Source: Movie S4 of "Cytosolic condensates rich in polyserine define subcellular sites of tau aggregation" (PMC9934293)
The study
The authors use HEK293 tau biosensor cells, which express fluorescently tagged tau fragments (K18 repeat domain with the P301S mutation). They add tau seeds from the brains of tau transgenic (Tg2541) mice by lipofection and ask how SRRM2, an RNA-binding protein normally found in nuclear speckles, comes to be found with tau aggregates.

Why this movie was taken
It is one of several live recordings of seeded cells in which full-length SRRM2 carries a Halo tag at its own gene. Green is tau-YFP, with aggregates appearing as bright green bodies; red is SRRM2-Halo; blue is Hoechst (DNA). Single merged panel. The paper gives 10-min intervals over 48 h for the figure that uses this movie; no clock or scale bar is visible in the first and last frames, and the delay between seeding and the first frame is not given. The file has 711 frames, of which about 238 are distinct, so many are repeats.

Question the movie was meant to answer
When and where do tau aggregates appear and grow in a seeded cell, and where is SRRM2 before, during and after that?

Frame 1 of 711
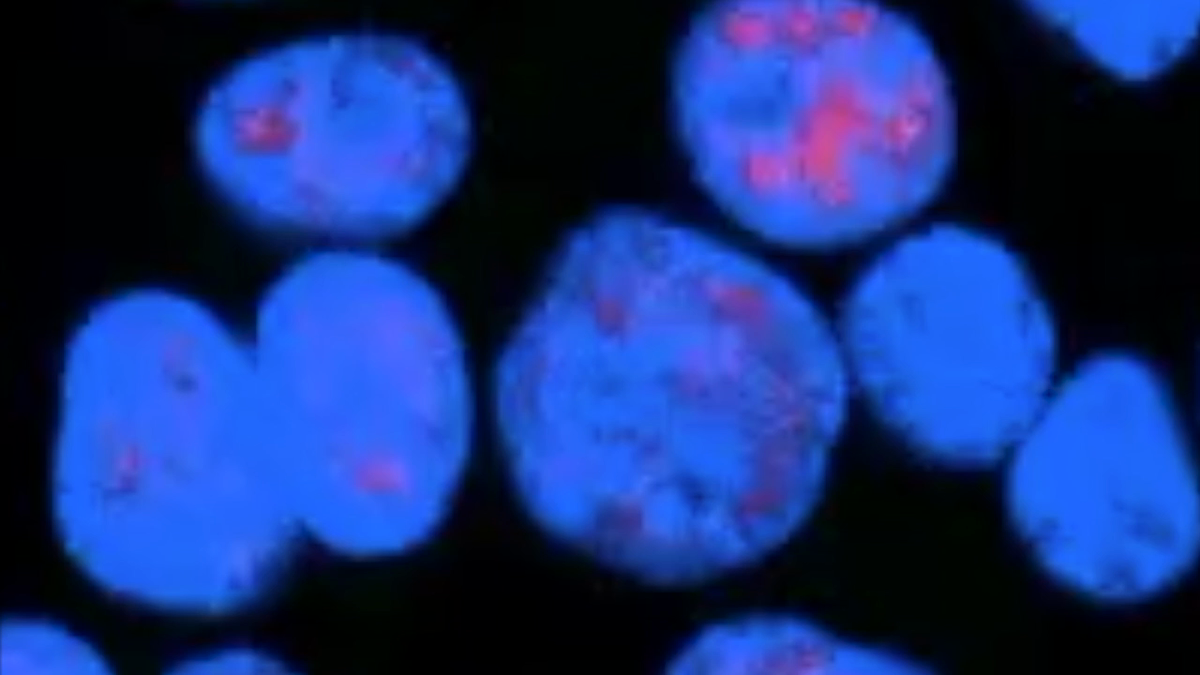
These HEK293 cells are in the state before visible aggregation: SRRM2 is confined to nuclei and tau-YFP has formed no bright bodies. All the nuclei have smooth outlines and no condensed chromosomes, so the cells look to be in interphase. Within them, SRRM2-Halo gathers in irregular patches separated by chromatin, as expected for nuclear speckles. These are membraneless condensates of splicing factors and RNA, for which SRRM2 is known to be a core scaffold, and its long disordered regions help hold them together.

SRRM2 level differs from cell to cell. One nucleus has several large, bright patches, a bigger neighbour has many fainter ones, and a few show almost none. That could reflect uneven tagging or ligand labelling, speckles out of focus, or strong Hoechst signal masking weak Halo.

The tau fragment is presumably soluble and spread thinly, since the cytoplasm is nearly dark. It carries the repeat domain that forms the amyloid core, and P301S makes it more prone to aggregate. Lipofected seeds should template its conversion, drawing dispersed tau into bright inclusions. The experiment asks whether SRRM2 then stays in speckles, joins tau aggregates within the nucleus, or accumulates with them in the cytoplasm, and in what order.

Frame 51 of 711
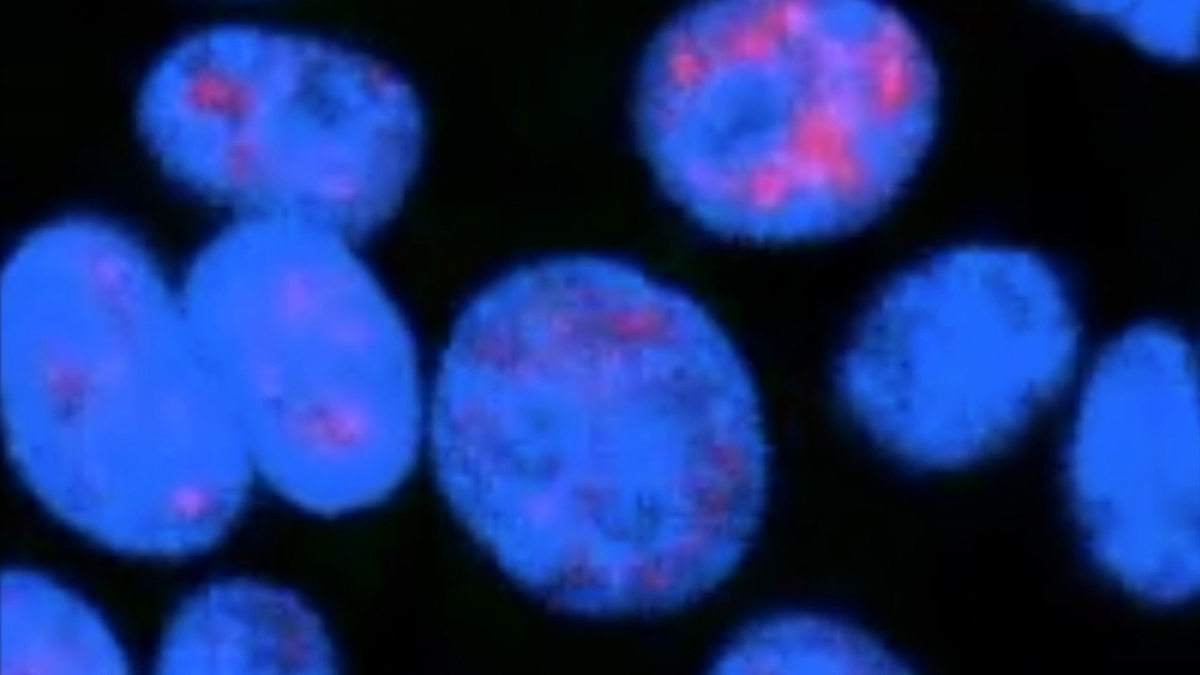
Seeded tau has still not converted into visible inclusions. About 17 distinct images have passed, roughly 3 h if the 10-min interval applies, and no bright tau-YFP body has appeared in any cell, while detectable SRRM2 remains nuclear. Seeds may still be leaving endosomes or templating assemblies too small to resolve.

The large cell's nucleus is meanwhile spinning. After a nearly still first 40 min, its SRRM2 patches and chromatin pattern sweep round together by about 310 degrees, clockwise as viewed, in just under 2 h, then almost stop. The faint speckles are therefore mostly carried by their nucleus and not rebuilt, although their outlines also change on the way. Pulling on the nucleus by microtubule motors probably drives this. An oval nucleus close by keeps nearly the same orientation throughout, so the spin belongs to the large cell and is not a drift of the whole culture. In the SRRM2-rich nucleus, patches persist but change outline and spacing around a round region poor in both DNA and SRRM2, probably a nucleolus.

The cells are moving too: the large cell and its SRRM2-poor neighbour have separated. No nucleus has entered mitosis, so this is a baseline of interphase movement against which later SRRM2 relocation can be judged.

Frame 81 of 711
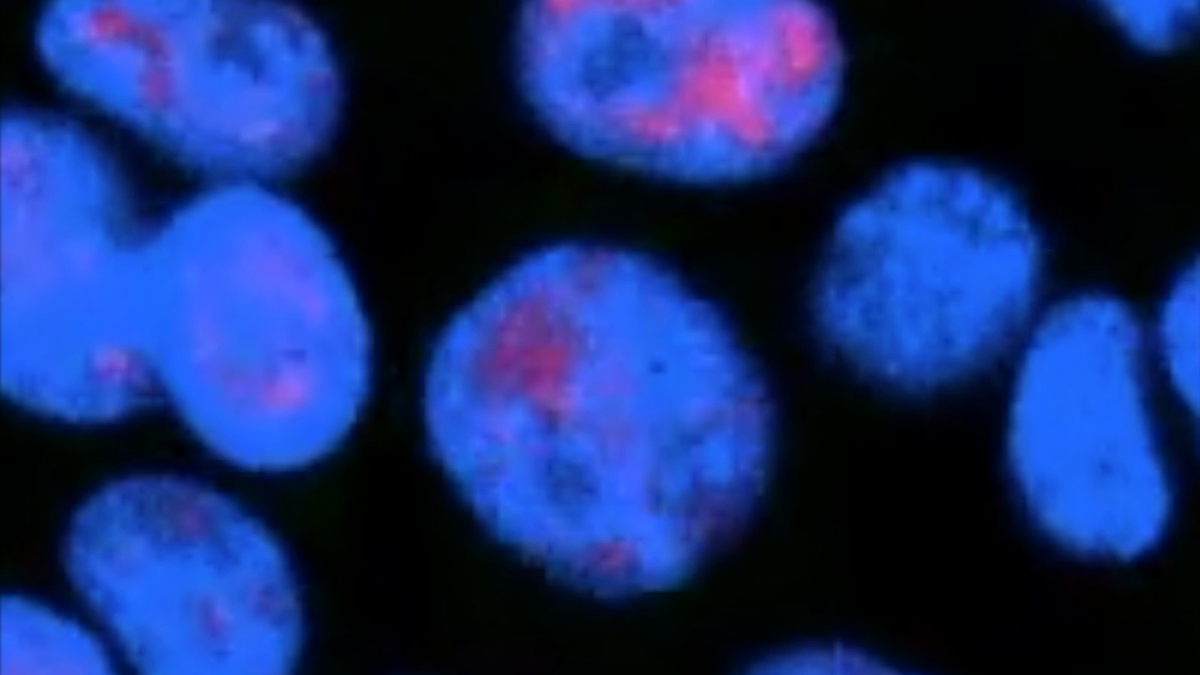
Seeded tau is still in its lag phase. About 10 more distinct images have passed (roughly 4.5 h from the start if 10-min intervals apply), and no tau-YFP inclusion is visible. Detectable SRRM2 is still confined to nuclei, so any rearrangement here precedes visible tau aggregation.

The SRRM2-rich nucleus keeps its large speckles, which gradually become a more connected mass beside the probable nucleolus, perhaps by contact and fusion. The nucleus also flattens and moves partly out of view, so rotation could contribute. In the large neighbour, SRRM2 stays scattered and shifting until a broad patch appears abruptly at the end. Such a sudden change could be speckle clustering or a patch turning into the optical section; it must persist to count as assembly.

In the adjoining pair, by contrast, the main SRRM2 spots hold their places as the nuclei move and press together. Speckles can thus travel with their nucleus while keeping their arrangement for over an hour.

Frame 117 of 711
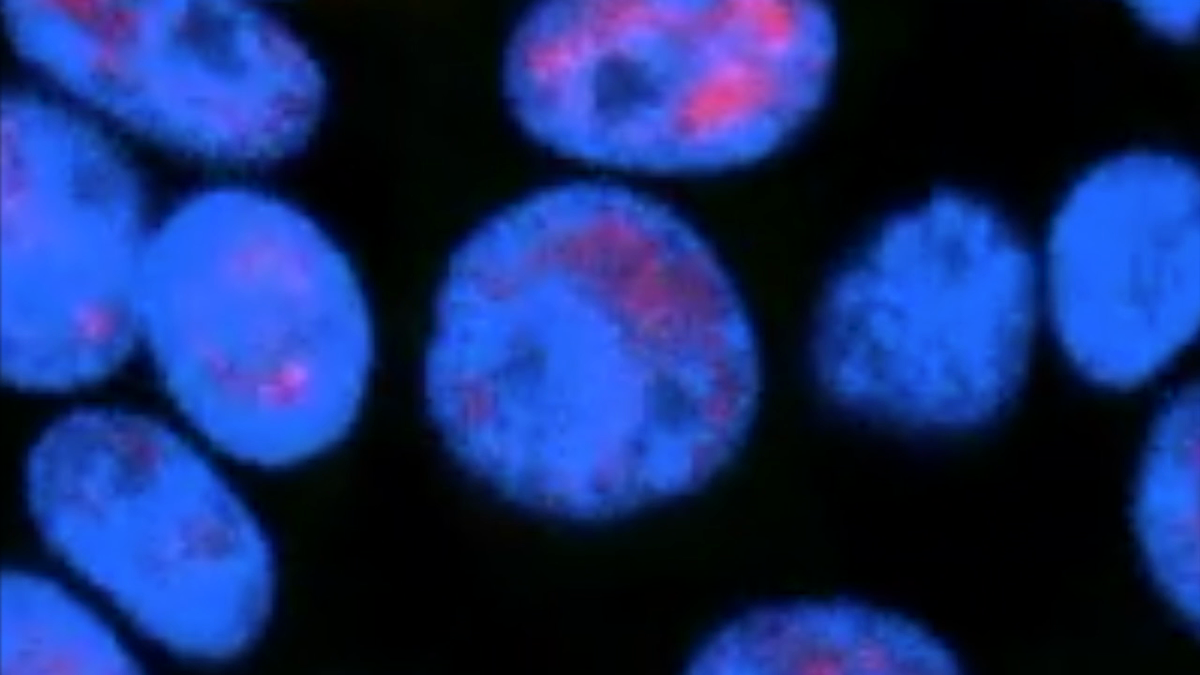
The large cell's nucleus is rotating within the plane and carrying its speckle material with it, now in the opposite sense to its first turn. The broad SRRM2 patch passes from one side of the nucleus through about three-quarters of a turn or slightly more, anticlockwise as viewed, and the DNA-poor regions, probably nucleoli, shift roughly with it. This takes about 12 distinct images, or 2 h at 10-min intervals. The patch noted earlier has therefore persisted. In other cells, dynein pulling on microtubules can turn nuclei, and a reversal would fit motors or attachment sites whose balance changes; nothing here reports those forces directly. The patch also loosens and becomes an arc, so its shape or depth changes too.

In the SRRM2-rich nucleus, the connected mass separates into patches around the probable nucleolus, so its earlier joining was not a stable fusion. A SRRM2-poor nucleus slides past its neighbour and broadens, mostly late in the interval.

Tau-YFP still forms no visible inclusion and detectable SRRM2 remains nuclear, so this reshuffling does not signal tau-linked relocation.

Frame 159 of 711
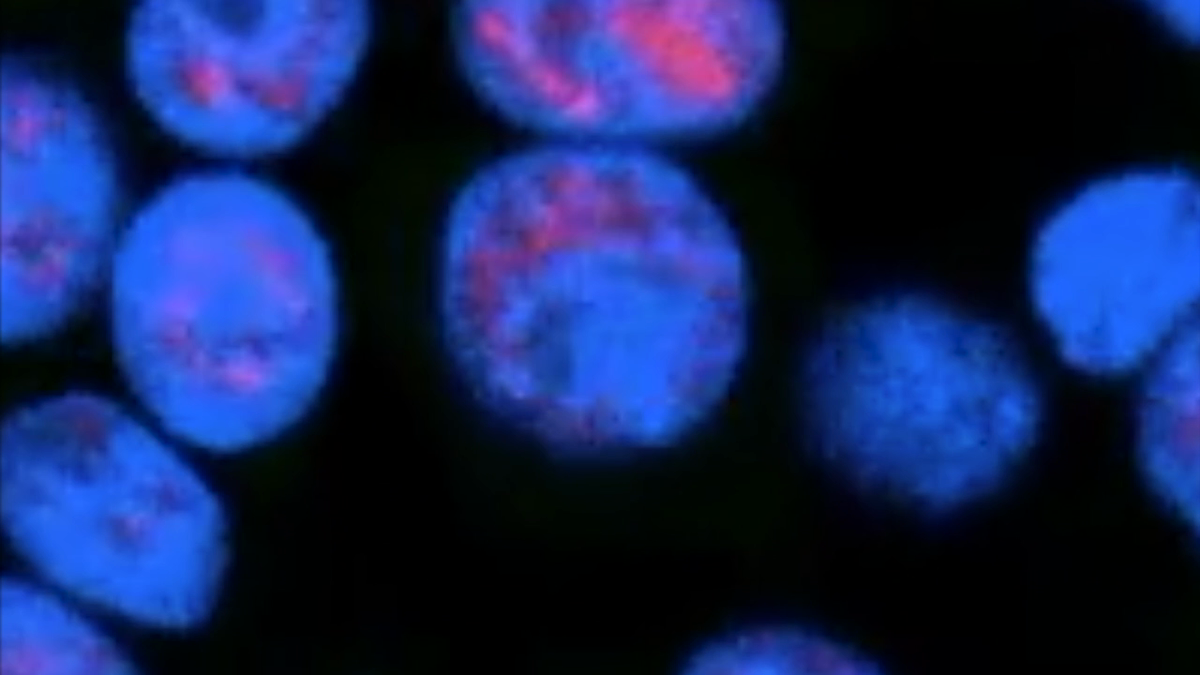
The seeded cells are still in the tau lag phase, roughly 9 h into the recording if 10-min intervals apply. No tau-YFP inclusion has appeared, and detectable SRRM2 stays inside nuclei.

The large cell's nucleus keeps turning, stalls, and then turns back. For about the first 70 min it continues anticlockwise by roughly 300 degrees, in steps that grow too large to follow with full confidence, and carries the SRRM2 patch round to the far side. The turn then nearly stops for about 40 min while the envelope is folded inward on one flank. As the fold rounds out, the nucleus swings the other way by about half a turn within 30 min, leaving its SRRM2 as an arc beside the SRRM2-rich neighbour. Cytoskeletal forces that spin the nucleus, or pressure from neighbouring cells, could have indented it while it was held. The patch also loosens and regroups on the way, so some speckle remodelling or tumbling through the optical section probably adds to the rotation.

The SRRM2-rich nucleus keeps its strong patches as it moves. An elongated nucleus nearby rounds up while its speckles remain beside the probable nucleolus. Speckles thus survive these shape changes without SRRM2 visibly leaving the nucleus.

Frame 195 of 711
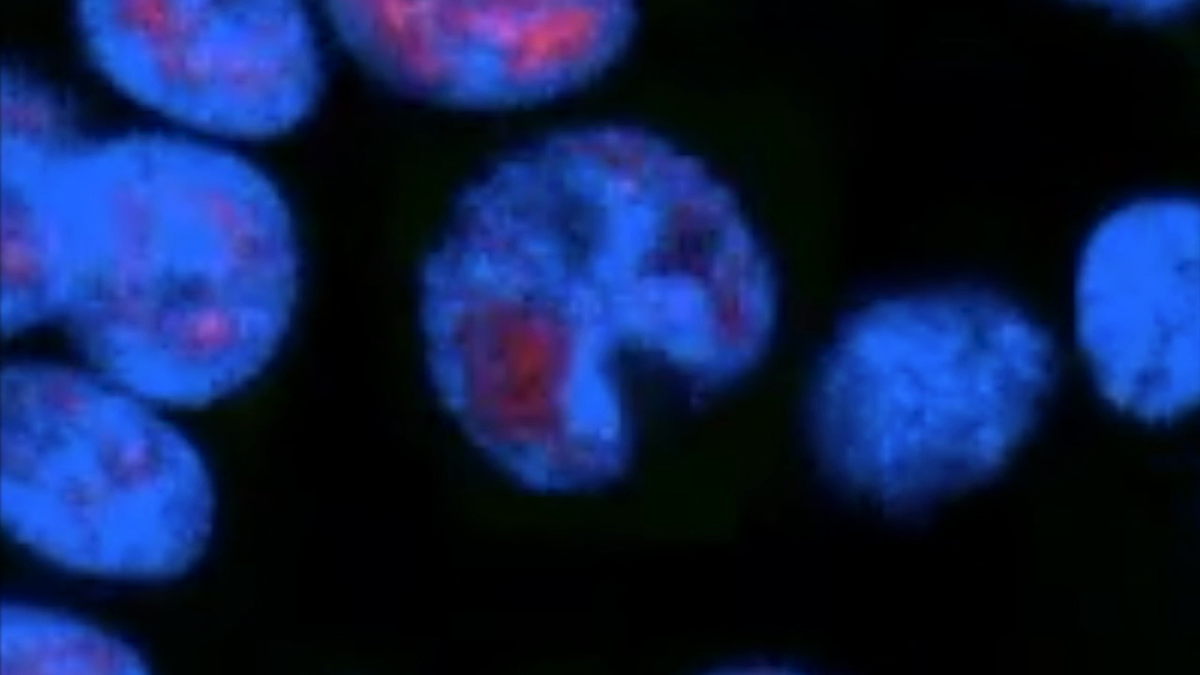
The large cell's nucleus spins fast and then folds in deeply, leaving a cleft that reaches almost to the nuclear centre. In about the first hour it makes roughly one more full turn, clockwise as viewed, and probably another half turn soon after, though the steps are then too large to be sure. Much of the apparent dispersing and regrouping of its SRRM2 is this rotation. Shallow notches on its edge come and go while it turns. Towards the end of this 2-h interval (near 11 h into the recording if 10-min intervals apply) the pattern changes too much to follow, and one indentation deepens sharply in the last few images.

Microtubule or actomyosin forces around the centrosome could both turn and indent the nucleus; in other human cells, dynein is recruited to nuclear pores in G2 and keeps centrosomes tethered to the nucleus [PMC2850381]. Rotation could also bring an existing groove into the section. Aggresomes indent nuclei in other cells, but no bright tau-YFP body fills this cleft; tau is only a faint cytoplasmic haze here, so a link to aggregation is a guess.

SRRM2 ends as a compact mass in a DNA-poor region beside the cleft, still inside the nucleus, and may yet prove transient. The neighbouring oval nucleus keeps its main SRRM2 spot and its orientation while pressing against the adjacent nucleus, so the strong remodelling is particular to the large cell.

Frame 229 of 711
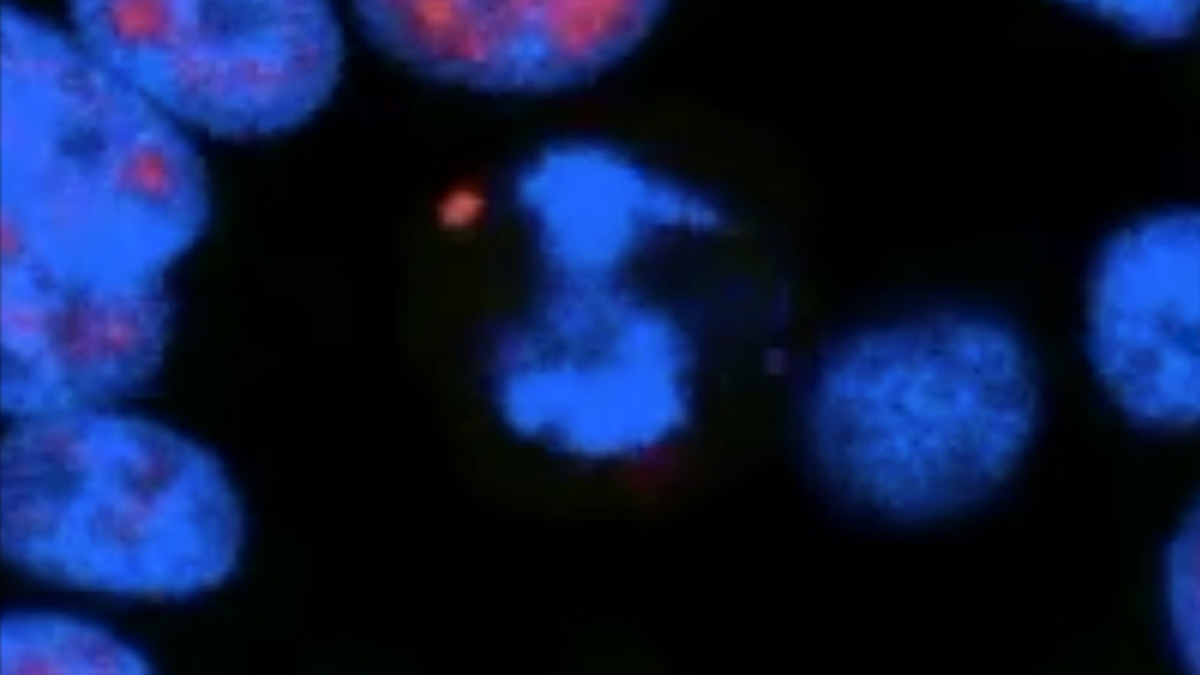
The large cell has entered mitosis, releasing SRRM2 from its speckles. Within about 20 min (assuming 10-min intervals), its chromatin condenses and the nuclear SRRM2 mass gives way to a faint haze through the cell. The deep cleft I tentatively considered in relation to aggregation was therefore more likely a prelude to mitosis, perhaps made by centrosomes and microtubules.

About 40 min into this interval, SRRM2 appears as a compact spot in the cytoplasm, just outside the chromosomes. It persists for more than an hour, and a weaker patch appears near the opposite chromatin mass towards the end. In other dividing cells, speckle proteins released when the nuclear envelope breaks down gather into cytoplasmic mitotic interchromatin granules between metaphase and anaphase [PMC8437436], so relocation alone need not reflect tau. No tau-YFP is detectable in the spot: its colour is that of SRRM2-Halo alone.

The chromosomes gather into two uneven masses joined by fainter chromatin, without clean division over nearly 2 h. A multipolar spindle, disordered alignment or a bridged anaphase could explain this. The interphase neighbours keep SRRM2 in their nuclei.

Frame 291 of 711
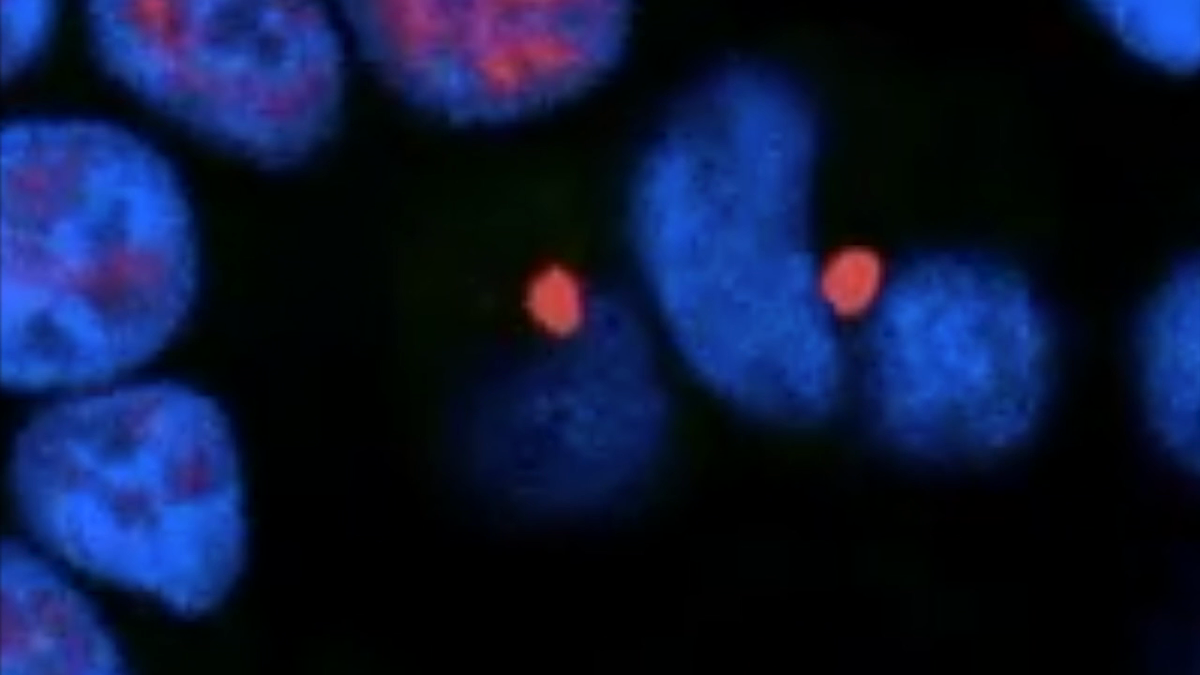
The large cell has divided, and each daughter inherits a compact cytoplasmic SRRM2 body instead of rebuilding nuclear speckles. About 20-30 min into this interval (assuming 10-min images), the chromosomes form a branched mass flanked by SRRM2 spots on opposite sides. They split within the next 10-20 min, so two chromatin masses are apart by about 40 min, with a few small fragments left near one of them. The earlier uneven masses were therefore probably disordered chromosomes before anaphase, and the branched mass suggests a spindle with more than two poles.

Over the next 2-3 h the chromatin decondenses, yet detectable SRRM2 does not return to either nucleus. The bodies brighten and enlarge, quickly at first and then slowly, each beside its nucleus and one at the concave flank, perhaps near the centrosome. Mitotic interchromatin granules normally disappear in late telophase as nuclear speckles re-form. In other human cells, mitotic errors that keep the abscission checkpoint active turn them into larger, longer-lived bodies and delay speckle assembly [PMC8437436]. After such an irregular division, that is a plausible explanation which needs no tau. Co-aggregation with tau could also trap SRRM2, but tau-YFP is only a faint haze around the bodies and not detectable in them. Interphase neighbours keep nuclear SRRM2.

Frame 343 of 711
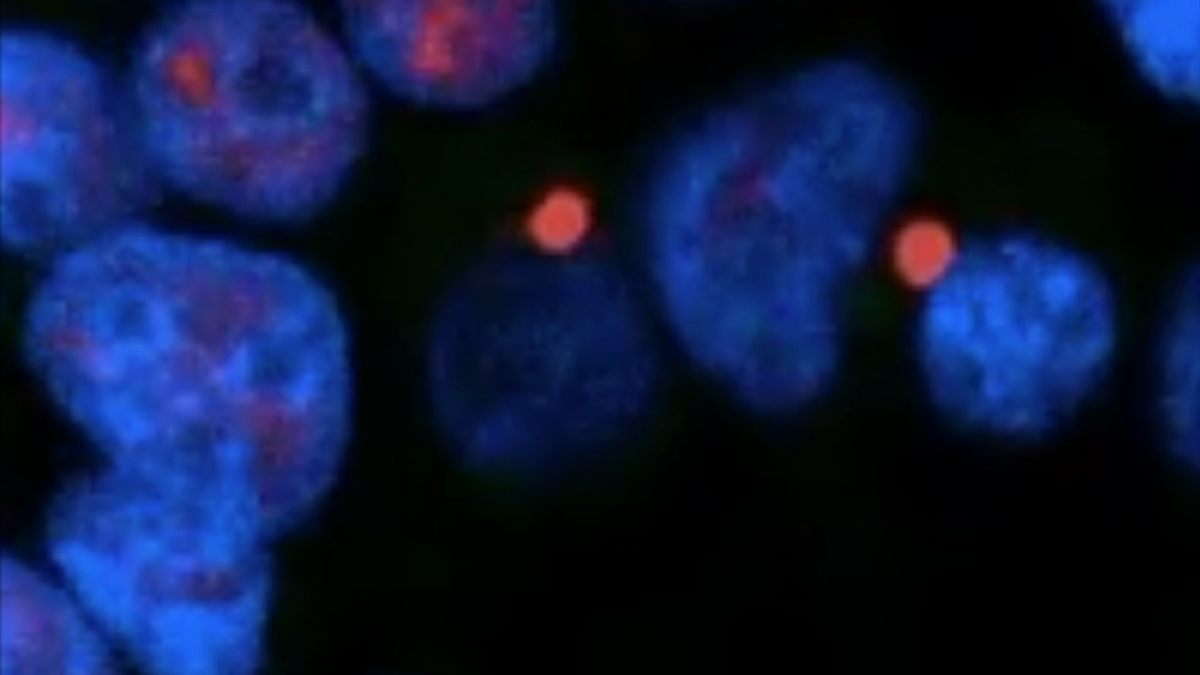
The cytoplasmic SRRM2 bodies are lasting structures that have stopped growing noticeably. Over about 17 distinct images (nearly 3 h at 10-min intervals), both stay compact and bright at a similar size, while the angular or oval outlines become rounder. Rounding could reflect surface tension in a fluid condensate, compaction, or body rotation, so it does not establish whether they are liquid or solid.

The bean-shaped nucleus now regains a little SRRM2 in a DNA-poor interior region, faintly from midway and clearer by the end. Import or speckle assembly is therefore probably not wholly blocked, although a focal shift could contribute. The bodies do not visibly shrink, so much SRRM2 still seems to be retained outside.

One body stays beside the dim nucleus. The other draws away from the bean-shaped nucleus and keeps pace with the round one, making my assignment of that body to a particular daughter uncertain without visible cell borders. Tau-YFP remains a faint haze, so co-aggregation is still unproven, and interphase neighbours keep nuclear speckles even as they press together.

